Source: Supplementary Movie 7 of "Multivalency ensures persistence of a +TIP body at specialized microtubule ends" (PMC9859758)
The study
The authors examine how three plus-end proteins, Kar9, Bim1 and Bik1, bind themselves and each other, using purified proteins and living Saccharomyces cerevisiae, and test what these interactions do for Kar9 on cytoplasmic (astral) microtubules.

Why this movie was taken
It is the wild-type reference for cells with a mutated Kar9 network. Kar9-mNeonGreen (green) marks Kar9, which binds microtubule plus-ends through Bim1. Spc42-mCherry (magenta) marks the spindle pole bodies, from which the microtubules grow. Microtubules themselves are not labelled; the authors take the distance from a Kar9 spot to its associated pole body as microtubule length. Single panel; live imaging at 25 °C, both colours acquired together, 17 planes 0.3 µm apart, maximum-projected for analysis, one time point every 3.5 s. The printed clock runs from 0 to 77 s. No scale bar is visible; original camera pixels were 173 nm.

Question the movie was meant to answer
Where is Kar9 relative to the spindle pole bodies, and how do its position and signal behave over time as microtubule length changes?

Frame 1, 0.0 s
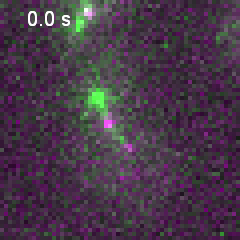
In a dividing budding yeast, the spindle must line up along the mother-bud axis before chromosomes separate. Each spindle pole body, embedded in the nuclear envelope, grows spindle microtubules inward and a few astral microtubules into the cytoplasm. Kar9 rides the astral plus-ends through Bim1 and, in other work, links them to the myosin Myo2, which hauls them along actin cables toward the bud (PMC3983083). Kar9 normally loads mostly onto the microtubules of one pole, usually the older, so that only this pole is pulled budward (PMC7895971). The plus-end keeps growing and shrinking, so the Kar9 assembly must hold on to a changing tip; this wild-type cell shows how well it does so.

The central cell has a short bipolar spindle: its two Spc42-marked poles lie about 1.4 µm apart if each displayed block is one camera pixel, which fits a preanaphase stage. Kar9 is strongly asymmetric, with one compact, bright cluster about 1.2 µm beyond one pole, roughly on the spindle axis, and a faint trail toward that pole. The cluster probably caps a short astral microtubule or small bundle. A weaker Kar9 signal runs between the poles and stands clearly above the cell's haze. The cell's diffuse background is widest around the dimmer pole and narrows on the Kar9 side; no neck is resolved, so the cluster only probably points budward. In a neighbouring cell, Kar9 lines about 1 µm beside a pole.

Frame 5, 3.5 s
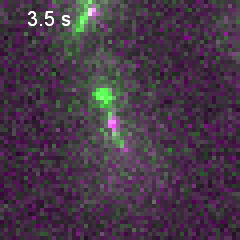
Kar9 keeps its hold on the same microtubule end while that end and the spindle shift slightly. The cluster stays compact and similarly bright and moves sideways by roughly 0.25 µm. The brighter pole moves the same way by about 0.2 µm, so their separation, about 1.2-1.3 µm, is unchanged within error and shows no clear growth or shrinkage. The dimmer pole moves slightly the opposite way, as if the spindle had turned by about 10-15° to line up better with the Kar9-bearing microtubule. A sideways pull or pivot at the plus-end could do this, but so small a shift in a weak pole could also be noise.

The weak Kar9 signal between the poles persists and is, if anything, stronger in the half nearer the brighter pole. It may be a minor pool on overlapping microtubules or near the poles; the projection cannot tell. In the neighbouring cell, Kar9 still forms a line from the pole, probably following the microtubule shaft.

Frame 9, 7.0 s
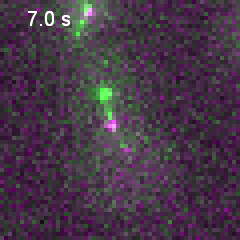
Kar9 stays at the microtubule end while some of it also lines the shaft: the main cluster remains compact, and a thin, now nearly continuous Kar9 track joins it to the brighter pole. This probably marks the astral microtubule itself, with Kar9-Bim1 bound along the lattice or travelling toward the tip. The cluster-to-pole distance rises from about 1.3 to 1.4 µm, so slight growth is possible but not established. The cluster loses about a quarter of its displayed signal in this step, too much at once for bleaching. Since clipped pixels can only hide loss, tighter packing is not the whole explanation; Kar9 has probably left the tip, perhaps for the shaft, unless the tip moved out of best focus.

The pole-to-pole distance is unchanged at about 1.25 µm, but the spindle and Kar9 microtubule now form a wider angle, so the better alignment I suggested at 3.5 s has not held and was probably jitter or a brief pivot. The weak Kar9 between the poles dims, leaving a spot beside the dimmer pole, while the neighbouring cell's Kar9 line dims and breaks up.

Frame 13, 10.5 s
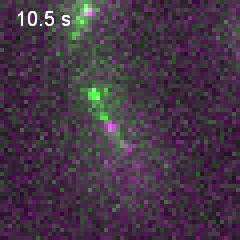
The Kar9-bearing microtubule swings about its pole while the spindle stays almost still. The Kar9 cluster shifts sideways by about 0.4 µm in 3.5 s, more than the earlier jitter, yet both Spc42-marked poles move about 0.1 µm. The microtubule turns by about 14° and now lies within roughly 10° of the spindle axis. In other work, astral microtubules of the daughter-bound pole wander by about this much in 3.5 s in wild-type cells and half as much without Kar9, beyond what heat alone would give (PMC3983083). Myo2 carrying Kar9 along actin could therefore drive this, but one swing is also within passive reach, and actin is not visible.

The cluster-to-pole distance rises from about 1.4 to 1.5 µm. This favours modest growth, with Kar9 keeping its hold on the tip, although a tilt into the image plane would also lengthen the projection. The shaft still carries Kar9, including a patch about 0.5 µm from the pole. A faint speck remains near the cluster's former position, perhaps on a second microtubule or just noise. Between the poles, weak Kar9 is a faint band again, and the neighbour's Kar9 line has re-formed.

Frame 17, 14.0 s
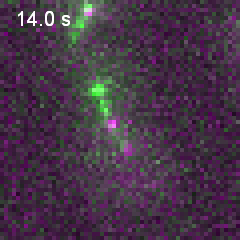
The Kar9-bearing microtubule keeps its length while its tip and its pole both move a little in the same direction. The Kar9 cluster and the brighter Spc42-marked pole each shift outward along the microtubule by about one camera pixel, leaving them about 1.6 µm apart. The growth suggested at 10.5 s therefore holds but does not continue. The dimmer pole barely moves, and spindle and microtubule turn together by roughly 5°, staying within about 10° of each other. A pull by Myo2 on the tip, passed down the microtubule, would produce this, but shifts this small could also be drift or noise.

Kar9 on the shaft now forms a brighter stretch about 0.5-1.1 µm from the pole, with a dimmer gap before the cluster. Some Kar9 may have moved tipward, as the kinesin Kip2 carries Bik1 in other work, or more may have bound the lattice; 3.5 s sampling cannot separate these. The speck beside the cluster is no longer distinct, so it was probably noise. The neighbour's Kar9 line persists.

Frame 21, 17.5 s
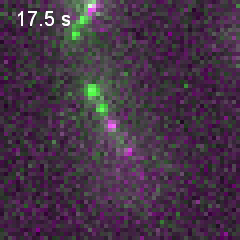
Kar9 on the shaft now sits in a compact second focus, about 0.85 µm from the brighter pole and halfway to the main cluster, where at 14.0 s it formed a stretch. The focus lies where the stretch was centred, so this interval gives no sign of net tipward transport; a Kip2-like motor would probably have moved it a few tenths of a micrometre. Kar9 could be held in a lattice patch, or the focus could cap a second, shorter microtubule running alongside, which the projection cannot separate.

The main cluster remains compact as it shifts sideways by about 0.2 µm, while both poles move less than a pixel. The Kar9-bearing microtubule thus turns by about 6°, to within roughly 5° of the spindle axis, continuing the alignment begun at 10.5 s. The cluster-to-pole distance, about 1.7 µm, is at most one pixel longer, so growth is unproven. In the neighbour, the Kar9 line now ends in a brighter spot, probably a plus-end.

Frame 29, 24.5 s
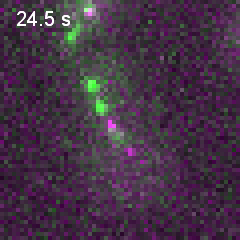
The Kar9-bearing microtubule has probably kept growing slowly, with Kar9 held at its tip. The main cluster shifts outward while the brighter pole stays almost still, taking their separation from about 1.7 to 1.9 µm. Each step is small, but the total rise from about 1.3 µm at 3.5 s gives roughly 1.7 µm/min, close to the growth of 1.4 ± 1.1 µm/min reported for bud-directed astral microtubules at 25 °C (PMC6754230). A changing tilt could still contribute.

The second Kar9 focus stays about 0.8-0.9 µm from the pole and looks larger, while the tip cluster, dimmer than at the start, moves slightly farther from it. A stationary focus again argues against transport by a Kip2-like motor and favours an anchored lattice patch or the end of a shorter, paused microtubule. A faint Kar9 bridge joins the two at 21.0 s, then weakens.

The weak Kar9 between the poles, above the cell's haze at every time so far, is now strongest in the half nearer the brighter pole, so it is not simply a pool at the dimmer pole. Alignment stays within about 10°. The neighbour's Kar9 has concentrated distally, about 1.4 µm from its pole, slightly farther than the 1.1 µm at 10.5 s.

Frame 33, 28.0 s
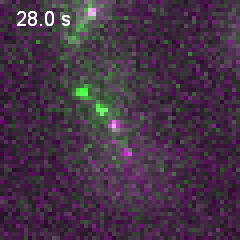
The outer part of the Kar9-bearing microtubule swings sideways while its base moves much less. The tip cluster moves about 0.5 µm in 3.5 s, yet the brighter pole shifts by under 0.2 µm. Seen from that pole, the tip turns by about 19°, the second Kar9 focus by about 10°. A rigid rod would have carried both equally, so either one microtubule bends, perhaps as Myo2 or cortical contact moves its tip, or the focus caps a separate, shorter microtubule. The difference is not far above the error in placing pole and focus, so it is only suggestive.

Kar9 stays compact at the tip through this swing, but the tip cluster is at its dimmest so far, roughly 40% below its displayed signal at 0 s, while the second focus remains bright. Kar9 may have moved to the shaft or been lost, or the fast-moving tip may be poorly captured. The tip-to-pole distance is now about 2.0 µm, consistent with slow growth, though this step alone is within error. The second focus remains about 0.9 µm from the pole but looks smaller, so its enlargement at 24.5 s did not last.

The microtubule has crossed the spindle axis to about 20° on the other side, so the earlier alignment was transient. Weak Kar9 between the poles fades, while some signal now overlaps the brighter pole. The neighbour's distal Kar9 dims.

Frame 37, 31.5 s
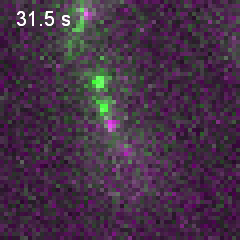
The Kar9-bearing microtubule reverses its swing, and Kar9 stays compact at its tip through the fastest movement so far. The tip cluster travels about 0.85 µm in 3.5 s and turns by roughly 28° around the brighter pole, which itself shifts by under 0.2 µm. It crosses back over the spindle axis to lie some 12-15° on the other side. A turn this large in 3.5 s is about twice the typical wild-type pivot and four times that of cells lacking Kar9 (from diffusion values in PMC3983083), so an active pull through Kar9 and Myo2 is likely, though neither motor nor actin is seen. The tip-to-pole distance stays near 1.9-2.0 µm, so this is pivoting without clear growth; the slow elongation has at least paused. The tip cluster regains about a quarter in signal, so the dimming at 28.0 s was brief.

The second Kar9 focus stays about 0.85 µm from the pole but turns only about 15°. If both foci sit on one microtubule, its bend has reversed with the tip leading, as expected if Myo2 or cortical contact drives the tip. Two microtubules pivoting separately would look similar.

The Kar9 signal overlapping the pole at 28.0 s has largely gone, so it was transient. In the neighbour, Kar9 again lines the shaft, now brighter near the pole.

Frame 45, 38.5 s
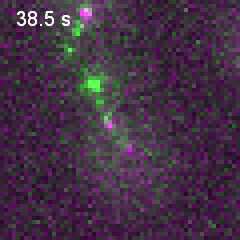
The Kar9-bearing microtubule has settled after its fast swing, and Kar9 has become more concentrated at its tip. The main cluster turns only about 7° around the brighter pole in 7 s, and the spindle turns about as far in the same direction, so the two stay about 15° apart. The tip stays 1.8-1.9 µm from the pole, so growth remains paused.

The second Kar9 focus weakens at 35.0 s. By 38.5 s, it is reduced to a faint patch about 1.05 µm from the pole, while the tip cluster looks broader and bright. Shaft Kar9 may have moved to the tip, or a lattice patch or second plus-end may have lost Kar9 separately; this interval cannot distinguish them. The remaining patch lies nearly on the tip-to-pole line, which fits one microtubule straightening once its tip stopped swinging.

Some Kar9 again sits beside the brighter pole, with a weak strand between the poles. The neighbour's shaft signal breaks into two spots.

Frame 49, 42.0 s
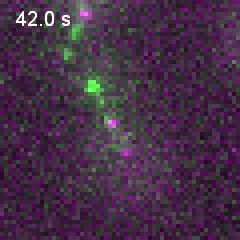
The spindle turns into line with the Kar9-bearing microtubule, while Kar9 stays compact at its tip. The two Spc42-marked poles shift in roughly opposite directions, turning the spindle by some 12-14° with no change in its length. The microtubule turns only about 6° the other way, so their angle falls from about 15-20° to under 5°. Force through a held tip could turn the spindle like this, but the cluster barely moves, and pole shifts of under 0.2 µm could be noise. Earlier alignments did not last.

The tip lies about 1.8 µm from its pole, so growth is still paused without clear shortening. The cluster has lost its dimmer surround, so its broadening at 38.5 s was brief. The faint shaft patch remains about 1.0 µm from the pole and on the tip-to-pole line, supporting a single, straight microtubule. Weak Kar9 persists beside the brighter pole and between the poles. The neighbour's distal Kar9 now lies about 1.9-2.0 µm from its pole, against about 1.1 µm at 10.5 s and 1.4 µm at 24.5 s, so that astral microtubule has probably been growing at around 1.5 µm/min.

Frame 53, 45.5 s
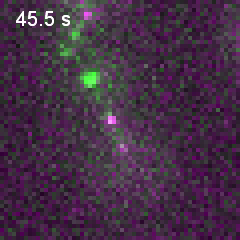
The Kar9-bearing microtubule appears to lengthen again after its pause, and Kar9 advances with its tip. The tip cluster moves about 0.3 µm outward along the microtubule, taking its distance from the brighter pole from about 1.8 to 2.0 µm. That only regains the earlier maximum, so tilt could contribute.

The whole spindle now moves toward the Kar9 side. Both Spc42-marked poles shift that way, carrying the spindle's midpoint about 0.15-0.2 µm, after it had stayed within about 0.1 µm of its mean position since the start. The spindle is about 1.3 µm long and within 10° of the microtubule. A pull on the tip could draw the spindle along while the plus-end grows. The neighbour's pole does not make the same move, so whole-field drift is unlikely.

Kar9 brightens and spreads slightly at the tip as the shaft patch nearly disappears, leaving faint signal behind the cluster. As at 38.5 s, tipward delivery or separate binding and release would both fit. The neighbour's distal Kar9 lies about 1.8-1.9 µm from its pole, so most of its earlier growth is kept.

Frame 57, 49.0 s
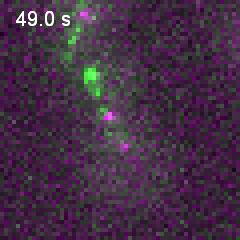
The Kar9-bearing microtubule nearly holds its length while tip and spindle move together toward the Kar9 side. The tip cluster and brighter pole each advance about 0.15-0.2 µm and stay 1.9-2.0 µm apart, so the gain at 45.5 s persists without further growth. The dimmer pole moves less, giving a pole separation of about 1.4 µm and an angle to the microtubule under 5°. Since 42.0 s the spindle's midpoint has advanced about 0.25-0.3 µm, several times its earlier scatter. The neighbour's pole does not advance with it, so this is probably a real displacement rather than drift. A pull by Kar9 and Myo2 on the held tip would produce it, and this is the first clear sign here that the tip may carry load; dynein pulling the same microtubule, as known from other work, is not excluded.

Kar9 forms a tail ending in a brighter spot about 1.2 µm from the pole, where only faint signal remained. Its return near the earlier patch weakens the idea of one-way delivery to the tip; reversible lattice binding or a second, shorter plus-end fits better. A small Kar9 spot beside the brighter pole is now clearer. The neighbour's Kar9 lines a microtubule turned by about 10°, with little length change.

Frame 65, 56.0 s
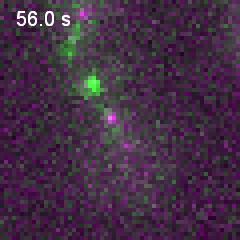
The Kar9-bearing microtubule has probably switched to shortening, and Kar9 stays with the retreating end instead of falling off. The distance from tip cluster to brighter pole drops from about 1.95 to 1.85 and then 1.7 µm, roughly 2 µm/min, which matches the 2.0 ± 1.4 µm/min shrinkage reported for bud-directed astral microtubules at 25 °C (PMC6754230). The pole moves by less than 0.1 µm, and the cluster's outer edge also retreats by about 0.3 µm, so redistribution of Kar9 alone is unlikely; tilt out of the image plane remains possible. In other systems, EB proteins like Bim1 usually leave shrinking ends, so the bright, compact cluster would fit a Kar9 network cohesive enough to follow depolymerization.

The inner end of the Kar9 tail stays about 1.2 µm from the pole while the tip backs toward it, until tail and cluster merge. The tip may be gathering lattice-bound Kar9, or approaching a shorter microtubule's end. Spindle length and alignment, within about 5°, hold, and the spindle neither slides back nor advances, so shortening does not visibly drag the pole. The neighbour's microtubule keeps a similar length, with Kar9 brighter distally.

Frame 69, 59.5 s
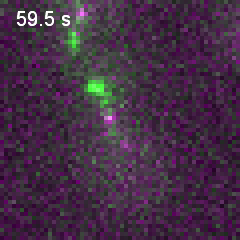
The Kar9-bearing microtubule probably keeps shortening, with Kar9 still held at its retreating end. The tip-to-pole distance falls from about 1.7 to 1.5 µm, which brings the average since 49.0 s to nearly 3 µm/min. The brighter pole shifts by only about 0.1 µm and the cluster's outer edge retreats. This step is small, but it is the third in a row in the same direction, which makes jitter less likely. The cluster remains bright, so shrinkage has not visibly shed Kar9.

Kar9 also reappears on the shaft, now as a bridge with a brighter patch about 0.7-0.8 µm from the pole, closer in than the earlier tail. The tip therefore does not simply gather all the shaft Kar9; some may be left behind or bind anew, or a second, shorter microtubule may carry it. The bridge meets the cluster off-centre, suggesting a bend or two microtubules.

The microtubule and spindle turn slightly in opposite directions, to about 10° apart, with no clear change in spindle length. The neighbour's distal Kar9 drops from about 1.8 to 1.3 µm from its pole and condenses there, so its microtubule has probably begun to shorten too, although loss of distal Kar9 could look the same.

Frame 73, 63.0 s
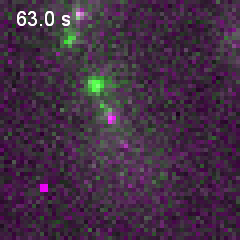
The Kar9-bearing microtubule has stopped shortening for now, and Kar9 stays on its tip as a compact, bright cluster. The tip-to-pole distance is about 1.6 µm, against roughly 1.45 µm at 59.5 s; this gain is under a pixel and comes partly from the brighter pole shifting slightly away, so it shows a pause or possible rescue rather than regrowth. The retained Kar9 fits a network that holds the end through shrinkage and after it.

Kar9 clears from the shaft just behind the cluster, but a weaker patch remains about 0.7 µm from the pole. It may be lattice-bound or cap a shorter microtubule; the cleared Kar9 could have joined the tip or dissociated.

The spindle stays about 1.3 µm long and realigns to within about 5° of the microtubule, though through subpixel shifts. Weak Kar9 between the poles fades. The neighbour's Kar9 dims without clear shortening. An isolated, sharp-edged square in the Spc42 channel is probably a detector artefact, not another pole.

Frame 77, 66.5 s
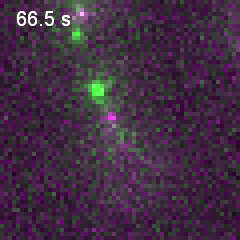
The Kar9-bearing microtubule probably shortens again, so the halt at 63.0 s was a brief pause or measurement scatter rather than a lasting rescue. The tip-to-pole distance falls from about 1.6 to 1.3 µm, mostly because the tip cluster retreats by a little over a pixel while the brighter pole stays almost still. Since 49.0 s the end has lost about 0.7 µm, yet Kar9 remains bright and compact there, strengthening the case for a network that holds on through depolymerization.

The separate shaft patch is gone, and a short Kar9 tail now reaches from the cluster to about 0.8 µm from the pole. The retreating tip may have met and absorbed the patch, or the patch may simply have lost its Kar9.

Microtubule and spindle remain within about 5°, although the second pole is barely distinct; weak Kar9 reappears near it. In the neighbour, Kar9 condenses into one brighter spot about a pixel closer to its pole, suggesting either shortening there too or redistribution.

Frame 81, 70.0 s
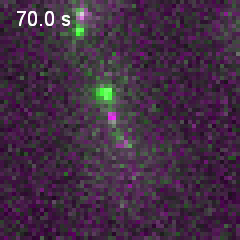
The Kar9-bearing microtubule keeps shortening, and Kar9 still travels with its end. The tip-to-pole distance falls from about 1.3 to 1.0 µm, nearly two pixels, while the brighter pole moves less than a pixel. That is about 5 µm/min, perhaps faster than before, though one interval cannot establish a change of rate. Since 49.0 s the projected length has roughly halved; tilt could contribute. The cluster remains bright, but its surround is smaller, so Kar9 is largely retained, with slight loss possible.

The tip also turns by about 12° around its pole, crossing the spindle axis to lie within roughly 10° of it. The spindle stays about 1.3 µm long, and its pole is not visibly drawn toward the tip. Faint Kar9 now spans most of the short gap to the pole, and weak signal persists between the poles and beside the second, which is distinct again.

In the neighbour, the Kar9 spot moves about a pixel closer to its pole for a second interval, favouring shortening there too.

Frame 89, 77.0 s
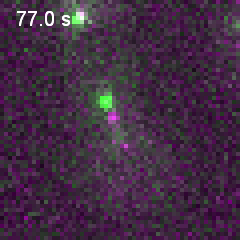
The Kar9-bearing microtubule shortens almost back to its pole, and Kar9 stays with the shrinking end. The tip-to-pole distance falls from about 1.05 to 0.85 µm at 73.5 s and 0.75 µm at 77 s, while the pole moves by less than 0.15 µm. That is near 2.5 µm/min, so the faster rate suggested at 70.0 s did not last. The cluster dims by about 15% at 73.5 s and partly recovers, ending about as bright as at 49.0 s although the microtubule has lost about three-fifths of its projected length since then. The brightest part of the cluster is clipped at the display maximum, which could hide moderate loss.

The neighbour's Kar9 also closes on its pole, from about 0.6 to 0.2 µm, and remains bright. A second microtubule doing this makes tilt a less likely explanation and supports a Kar9-Bim1-Bik1 network cohesive enough to persist on depolymerizing ends, though binding itself is not seen.

The spindle stays about 1.3-1.4 µm long, with the microtubule now within 5° of its axis. Weak Kar9 near the second pole dims but stays above the haze.

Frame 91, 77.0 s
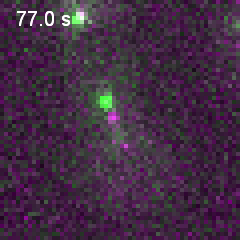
The system has not advanced: the clock still reads 77.0 s, and neither the Kar9 signal nor the Spc42-marked poles change, so this is the same time point held at the movie's end. The stillness therefore does not mean that the Kar9-bearing microtubule has paused or been rescued. Whether it regrows or vanishes into its pole, and whether Kar9 would then stay there, is not shown.

The final state has Kar9 in one compact cluster about 0.75 µm from the brighter pole, after roughly 1.2 µm of projected shortening since 49.0 s, averaging about 2.6 µm/min with a brief halt. Kar9 thus followed the same end through growth, swinging and probable depolymerization. Persistence fits a cohesive Kar9 network, but only comparison with the mutants can test that.

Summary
The spindle pole bodies of a budding yeast cell grow spindle microtubules into the nucleus and astral microtubules into the cytoplasm. In other work, Kar9, bound to plus-ends through Bim1, links astral tips to Myo2 and actin, orienting the spindle toward the bud (PMC3983083). Here a short, probably preanaphase spindle keeps its poles about 1.3-1.4 µm apart, with Kar9 strongly biased to one pole, on what is probably the narrower side of the cell. Kar9's cluster lies about 1.2 µm from that pole at 0 s, 1.7 µm at 17.5 s and 1.9 µm at 24.5 s, suggesting growth near 1.7 µm/min. The tip swings by up to 28° in 3.5 s between 24.5 and 31.5 s, then holds near 1.8-2.0 µm until 49.0 s. Between 42.0 and 49.0 s the whole spindle steps about 0.25-0.3 µm toward the Kar9 side and stays there. The microtubule then probably shortens at about 2.6 µm/min, with a brief halt near 63 s, to about 0.75 µm at 77 s. Both rates fit astral microtubules in other work (PMC6754230). Kar9 remains a compact tip cluster throughout, while its shaft signal appears and disappears. A neighbour's Kar9 also moves out, from about 1.1 to 1.9 µm from its pole by 42 s, then back to about 0.2 µm between 56 and 77 s. Neither neck nor motor is visible, so budward pulling is inferred.

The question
The movie answers this partly. Kar9's position is clear: one main cluster lies outside the spindle, beside one pole, with variable shaft signal and a weak signal between the poles that varies but does not vanish. As length changes, the cluster keeps its place at the presumed tip, moving outward (0, 17.5 and 42.0-45.5 s) and back (49.0, 59.5, 70.0 and 77.0 s). Kar9 therefore persists through probable shrinkage, though nothing marks the microtubule, and tilt could change projected length. Its displayed tip signal does not follow length: it falls by about 40% while the microtubule grows and a second focus stands on the shaft (0 to 28.0 s), recovers, and at 77 s is about what it was at 49.0 s. Clipping at the display maximum prevents finer quantification. Whether the Kar9 network causes this persistence needs the mutants.

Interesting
1. A second Kar9 focus stays about 0.8-0.9 µm from the pole between 17.5 and 31.5 s while the tip moves outward. It could be a lattice patch or a shorter microtubule's end. A cargo of Kip2, which moves at about 6 µm/min in other work (PMC6754230), would have left. The focus is fairly certain, its identity is not; labelled tubulin with faster imaging would separate these.

2. Between 24.5 and 31.5 s the tip turns nearly twice as far as this focus, by about 19° and 28° against 10° and 15°, in both directions. One microtubule may bend under force at its tip, or two may pivot separately. The tip's swing is clear, the difference only moderately so; labelled tubulin, with Myo2 mutants or brief latrunculin treatment, would test it.

3. The spindle advances toward the Kar9 side while the microtubule is long (42.0-49.0 s), but hardly moves as the microtubule then shortens by about 1.2 µm. The first step fits a pull on a held tip; afterwards Kar9 may hold the shrinking end without firm cortical anchorage, or the spindle may resist. Both movements are fairly certain, their causes are not; imaging cortex, actin and microtubules in 3D would test it.

